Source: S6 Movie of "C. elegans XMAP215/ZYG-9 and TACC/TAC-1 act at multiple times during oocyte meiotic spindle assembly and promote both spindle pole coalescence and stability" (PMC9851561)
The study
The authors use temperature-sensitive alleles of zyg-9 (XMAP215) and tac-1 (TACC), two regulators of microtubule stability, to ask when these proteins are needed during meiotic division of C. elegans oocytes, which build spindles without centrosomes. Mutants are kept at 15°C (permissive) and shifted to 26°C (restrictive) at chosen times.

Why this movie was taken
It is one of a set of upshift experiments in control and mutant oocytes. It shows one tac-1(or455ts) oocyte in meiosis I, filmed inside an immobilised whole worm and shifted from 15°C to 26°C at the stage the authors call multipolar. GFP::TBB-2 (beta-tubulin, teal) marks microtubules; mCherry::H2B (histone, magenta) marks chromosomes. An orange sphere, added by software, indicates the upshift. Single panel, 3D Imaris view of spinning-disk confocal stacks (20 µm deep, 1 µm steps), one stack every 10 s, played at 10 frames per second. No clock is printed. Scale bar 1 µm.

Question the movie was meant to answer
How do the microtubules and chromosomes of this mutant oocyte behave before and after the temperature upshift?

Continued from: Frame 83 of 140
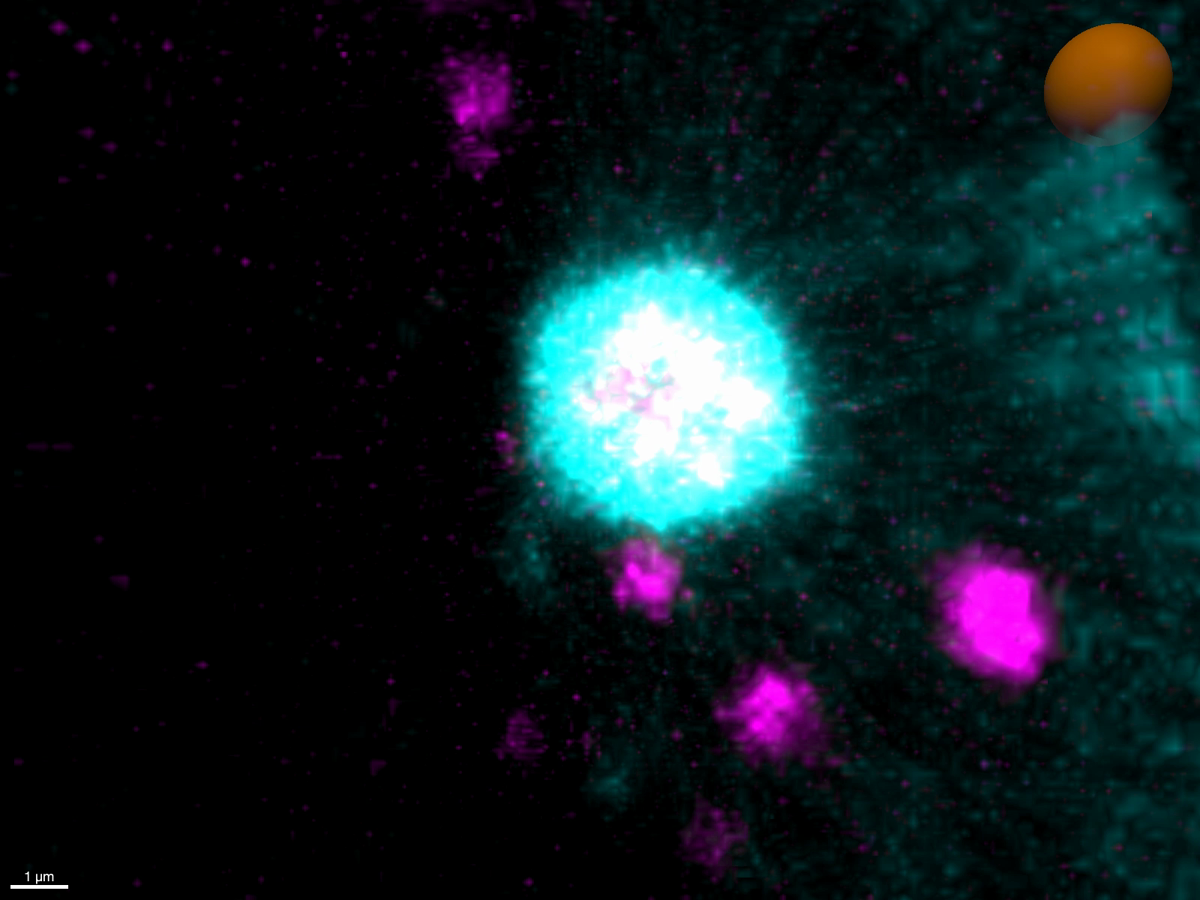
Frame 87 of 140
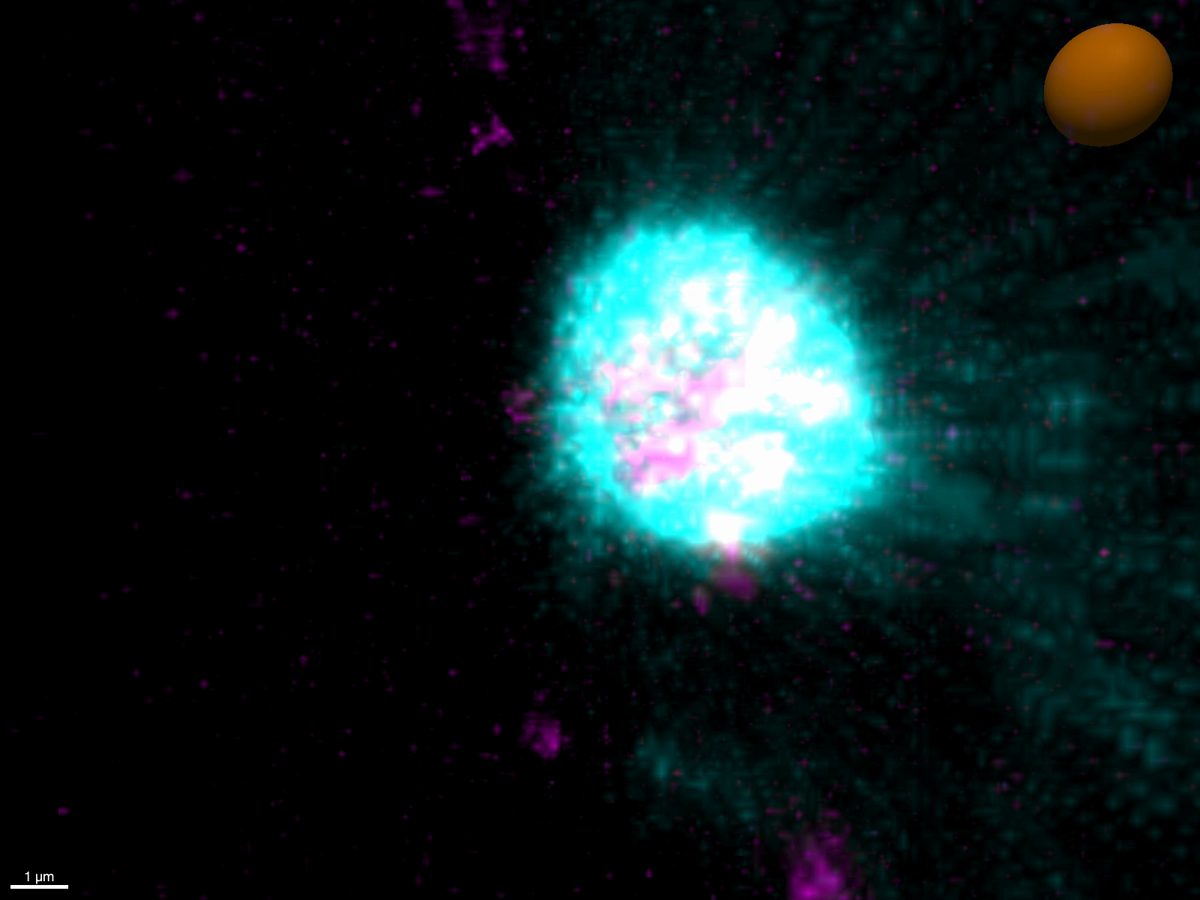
The oocyte keeps its dense, rounded spindle with no pole axis, and its apparent growth over the last 10 s is probably mostly displacement rather than assembly. The GFP::TBB-2 mass stays near 5 µm across for about 30 s, then measures roughly 6 µm in every direction, and the bivalent group spreads by a similar proportion. The bright outside nucleus leaves view in the same step, so the tissue has moved. This makes the shrinkage I noted at frame 83 likely to be partly an effect of depth.

The bivalents now look more separated, as an open mCherry::H2B rosette with lobes toward one side and less tubulin overlap on the other, where tubulin over the chromosomes has dimmed slightly. A tilted ring seen nearly end-on would fit, but so would unaligned bivalents in a collapsed spindle, and local thinning of microtubules cannot be excluded; no two sets are moving apart.

A small histone body beside the spindle comes to overlap its edge. It could be an outside nucleus lying across the spindle in projection, so it is not evidence of a bivalent being expelled or captured.

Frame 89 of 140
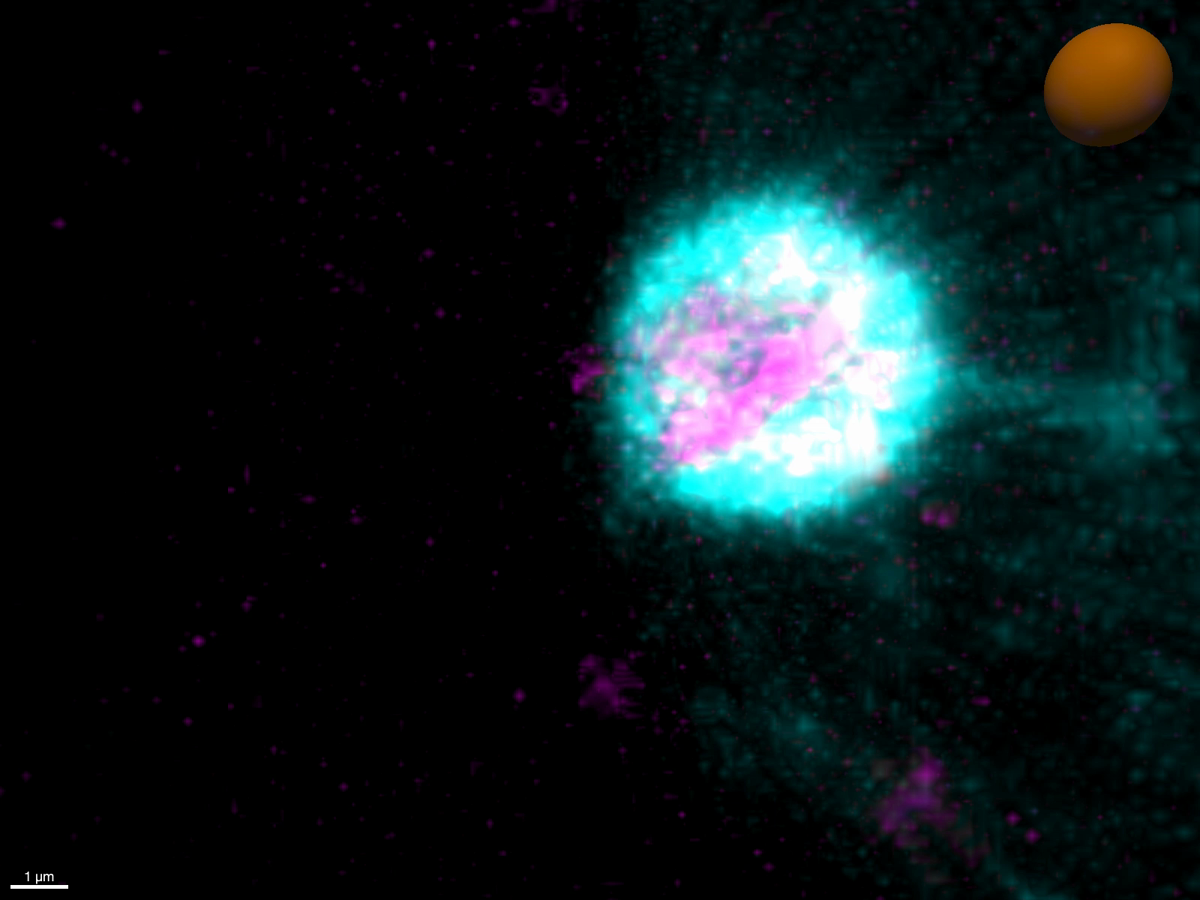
The oocyte appears to be starting to lose spindle microtubules about ten and a half minutes after upshift, while the spindle keeps its rounded outline. The GFP::TBB-2 mass stays about 6 µm across with no pole axis, but tubulin over the chromosomes dims over both 10 s steps, by nearly a tenth in all, while mCherry::H2B does not. A change in depth should weaken both, so early disassembly is likely, although 20 s is short.

The bivalents look more connected than before: their separate lobes now appear as a nearly continuous oblique band, with fainter histone signal beside it around a small gap. Thinner tubulin would expose the chromosomes in this way. The whole spindle also shifts by more than 1 µm in the second step, so a new viewing angle or depth probably contributes; this is too fast to be congression. A tilted chromosome ring could look like this, as could bivalents clustering without order in a collapsed spindle.

No two chromosome sets separate. The small histone body that overlapped the spindle's edge fades from that spot, which supports its being an outside nucleus, whereas another at the opposite edge moves with the spindle, so its identity stays open.

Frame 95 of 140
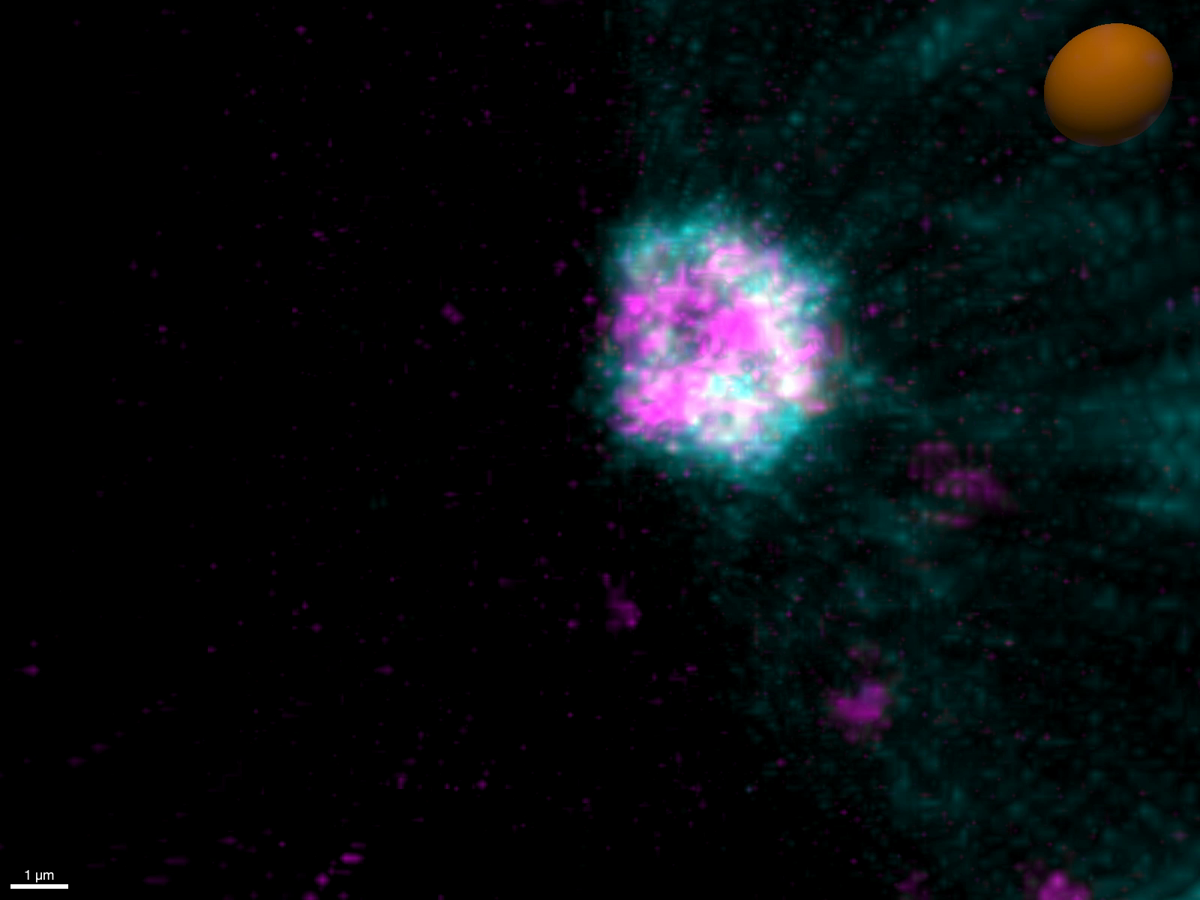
The oocyte's spindle is clearly losing microtubules by about eleven and a half minutes after upshift. GFP::TBB-2 dims throughout the minute, most sharply about 40 s in, and its outline shrinks from about 6 to 4.5 µm. mCherry::H2B stays bright and still spans about 4 µm, and cytoplasmic tubulin fades far less than the spindle's outer rim, which loses more than half its signal. A change in depth alone should weaken both markers, so this is probably real loss of polymer, unlike the earlier fluctuations in size.

In other C. elegans oocytes, most pole microtubules disappear during anaphase (PMC7328010), and the study's control oocyte loses its outer tubulin at almost the same time after upshift as its two chromosome sets separate. Anaphase onset is therefore a good candidate here; instability after TAC-1 loss is the alternative, and either could act on a collapsed spindle.

The bivalents still form one lobed group around a weaker centre, now reaching almost to the spindle edge because the surrounding tubulin has thinned. No two sets are visible, but in an end-on view separation along the line of sight would be hidden.

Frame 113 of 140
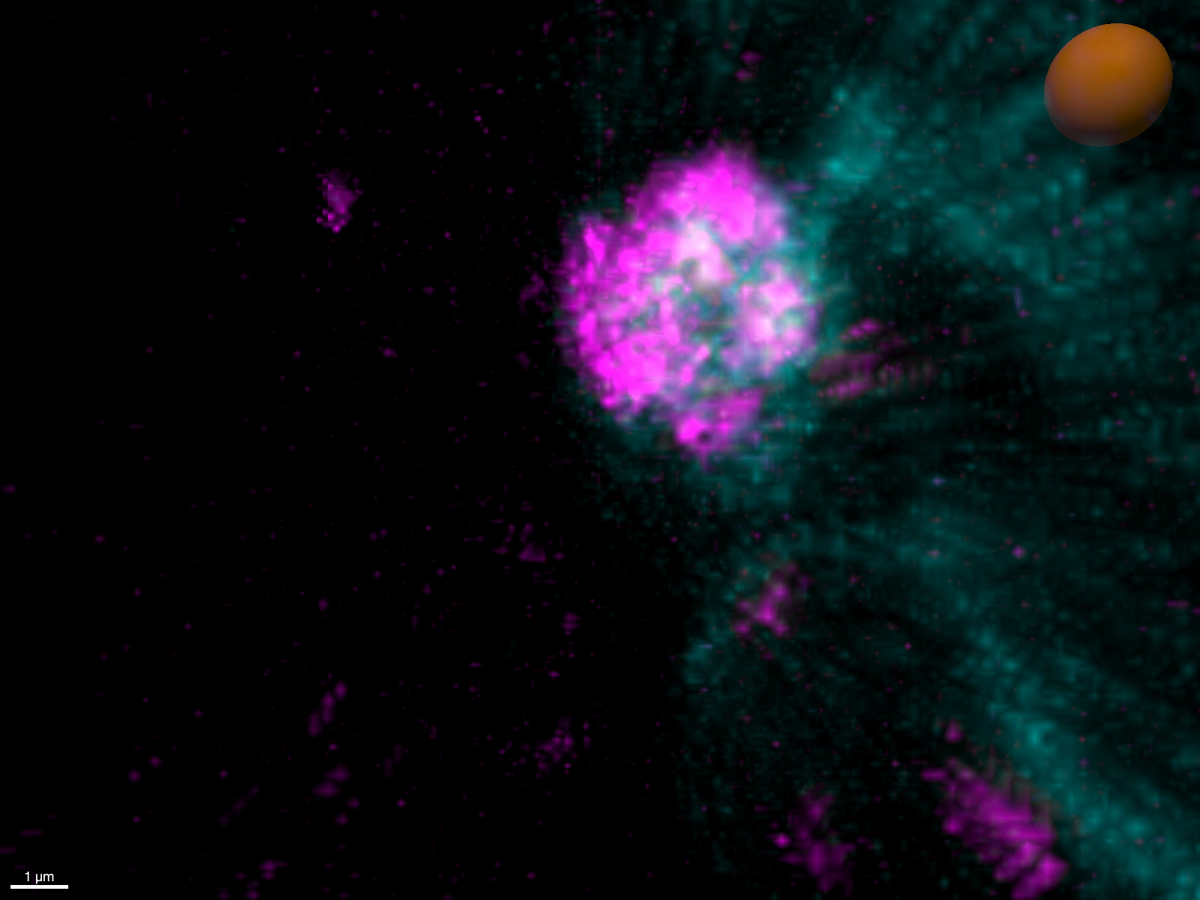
The oocyte strips most of the microtubules from the outside of its spindle, leaving tubulin mainly among the chromosomes about fourteen and a half minutes after upshift. The GFP::TBB-2 rim is largely gone within the first minute and does not return, while mCherry::H2B stays bright and cytoplasmic tubulin strengthens into fibrous streaks. This supports real loss of spindle polymer, as I proposed at frame 95.

In other C. elegans oocytes, pole microtubules disappear in anaphase while microtubules between the homologue sets persist. The tubulin left here could be such an array seen nearly end-on, but it could also be the remnant of a collapsed spindle without TAC-1.

The chromosome group narrows to about 3 µm, then widens to roughly 4.5 by 5.5 µm over the last minute as a lobed ring. Tilting or depth could contribute, and no two sets are resolved, so segregation is unproven. A histone body at the edge comes and goes, so it is probably outside the spindle.

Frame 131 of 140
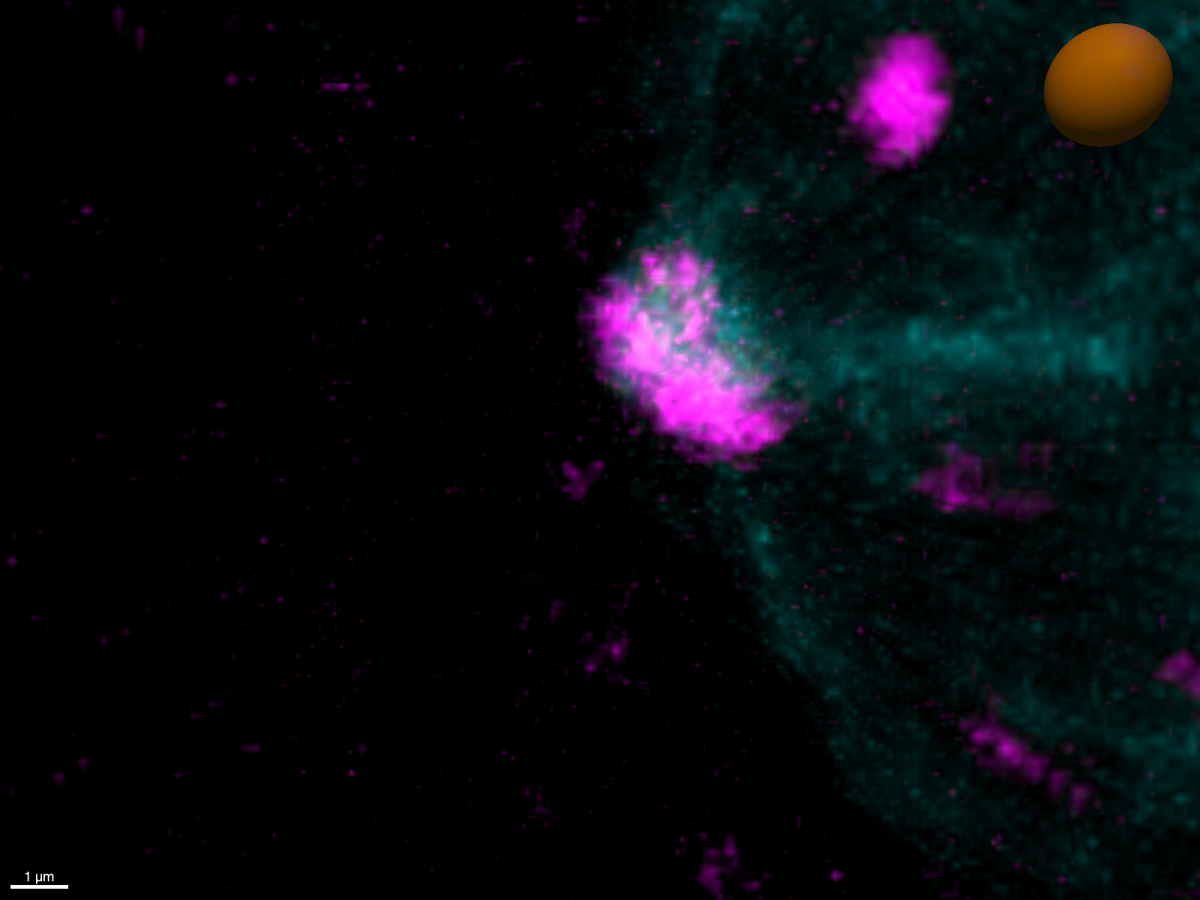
The oocyte now holds its chromosomes in a compact, curved band against its edge, about 17 and a half minutes after upshift. The lobed ring marked by mCherry::H2B turns into a band about 6 µm long and 2.4 µm wide within the first minute, then shortens to about 4.2 µm. Turning from face-on to edge-on would produce the first change quickly, and chromosome clustering may explain the later shortening. GFP::TBB-2 remains weak, first on the cytoplasm-facing side and then between two arms of histone signal that are joined at one end.

In the study's control oocyte, anaphase gives two parallel plates with tubulin between them. Here the edge-on band has no comparable second plate facing it across the tubulin, so wide, clean segregation along that axis looks unlikely. The two arms could be poorly separated sets, but their gap is clearest about 30 s before the end and then narrows, so they could also be a tilted ring. Polar body extrusion is not shown.

A histone body emerges beside the band and moves several micrometres inward. Another outlying body shifts similarly, so it is more likely an outside nucleus than a departing chromosome set, though overlap hides its origin.

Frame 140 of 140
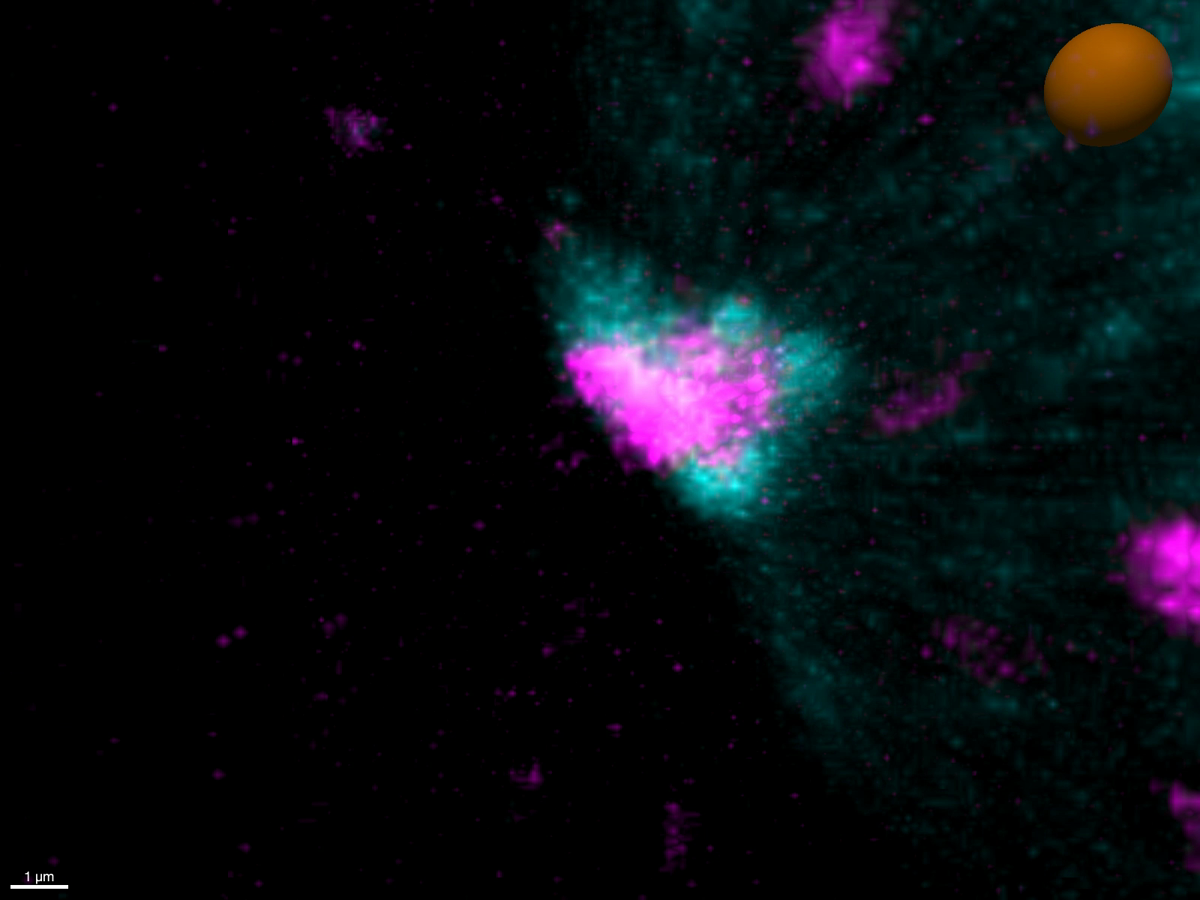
The oocyte is building microtubules around its chromosomes again, about 19 minutes after upshift. GFP::TBB-2 first thickens gradually on one flank over about a minute, then in the last 20 to 30 s spreads along the cytoplasm-facing side and ends as three or four dense patches. mCherry::H2B and cytoplasmic tubulin do not brighten to match, so this is probably new assembly rather than a change in depth.

In other C. elegans oocytes, a meiosis II spindle assembles around the remaining chromosomes after anaphase I. This regrowth fits that timing, making the tubulin loss I described at frames 95 to 113 more likely to be anaphase than simple collapse. It also shows that assembly can still occur without normal TAC-1 function, though no bipolar axis has formed.

The chromosomes briefly resolve into a compact cortical band and a looser, dimmer group inward, within the tubulin, before overlapping again. These could be two poorly separated sets, but no polar body is visible, so the outcome of segregation stays unresolved as the movie ends.

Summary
A C. elegans oocyte builds its meiotic spindle without centrosomes: microtubules assemble around the bivalents and, in other oocytes, foci merge into two poles. TAC-1, with ZYG-9, influences microtubule stability. This oocyte began with scattered bivalents and diffuse tubulin, and by 3 min had formed a microtubule cage. The upshift marker appeared at 4 min. The network then compacted from about 12 to 7 µm. By 8 min it held about three broad microtubule masses, which became a two-sided, blunt-ended spindle by about 11 min, with bivalents in a rough band but no tight plate. From about 13 to 14 min the spindle looked round, either seen end-on, shortened or with its poles collapsed. It lost microtubules from about 14.5 min, mostly by 16.5 min, and tubulin stayed low until about 22 min, while histone signal stayed strong. The chromosomes then lay compactly at the oocyte edge, and new microtubule patches appeared beside them in the last minutes, to 23 min. Neither clear homologue segregation nor polar body extrusion was shown. Sizes are approximate, because the whole spindle can look a third larger within 10 s as it moves in depth.

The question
Partly answered. Before upshift, the microtubules formed a cage around unaligned bivalents (frames 19 to 23). After upshift, they still compacted, formed multiple masses (frames 49 to 61) and became roughly bipolar (frames 68 to 76), so upshift at this stage did not block assembly or visible coalescence. The study's control oocyte, upshifted at the same stage, had two opposite masses within about 3 to 4 min, against about 7 min here, so pole coalescence was probably late. Rounding (frames 79 to 83) and tubulin loss (frames 87 to 100) came at nearly the same times after upshift as in the control, which favours normally timed progress into anaphase over simple collapse. The control then showed two parallel plates with tubulin between them; this oocyte kept one chromosome group with tubulin still over it, later a band at the edge, so segregation was probably poor, though part of it could be hidden by an end-on view. Comparing one oocyte of each kind cannot settle a TAC-1 defect.

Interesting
1. The round spindle (frames 83 to 89) may be a bipolar spindle viewed end-on or shortened, or a collapsed one. I lean slightly toward the first, with low confidence, because the bivalents looked like a rosette, neighbouring nuclei moved, and the control also rounds. Against it, ASPM-1 ends largely in one big mass in another tac-1 oocyte of the study, and foci fuse and split after ZYG-9 or TAC-1 knockdown (PMC7328010). Measuring pole separation in 3D with ASPM-1 would decide.

2. Tubulin returned after its loss, as three or four patches mainly on the cytoplasm-facing side. Regrowth is fairly certain; calling it meiosis II assembly is a moderate-confidence guess, supported by a tubulin low point near 20 min, close to the shortest meiosis I durations in control oocytes (1280 to 2125 s, PMC7328010). Longer filming, with chromosome counts and a membrane marker for the polar body, would test it.

3. Fibrous tubulin in the cytoplasm is much more visible here than in the control movie. Cortical microtubules increase after ZYG-9 knockdown (PMC7328010), so this could be an effect of losing TAC-1 function, but another upshifted tac-1 oocyte shows little of it, and depth or display settings may differ (low confidence). Measuring cortical tubulin at a fixed depth in many control and mutant oocytes would test it.

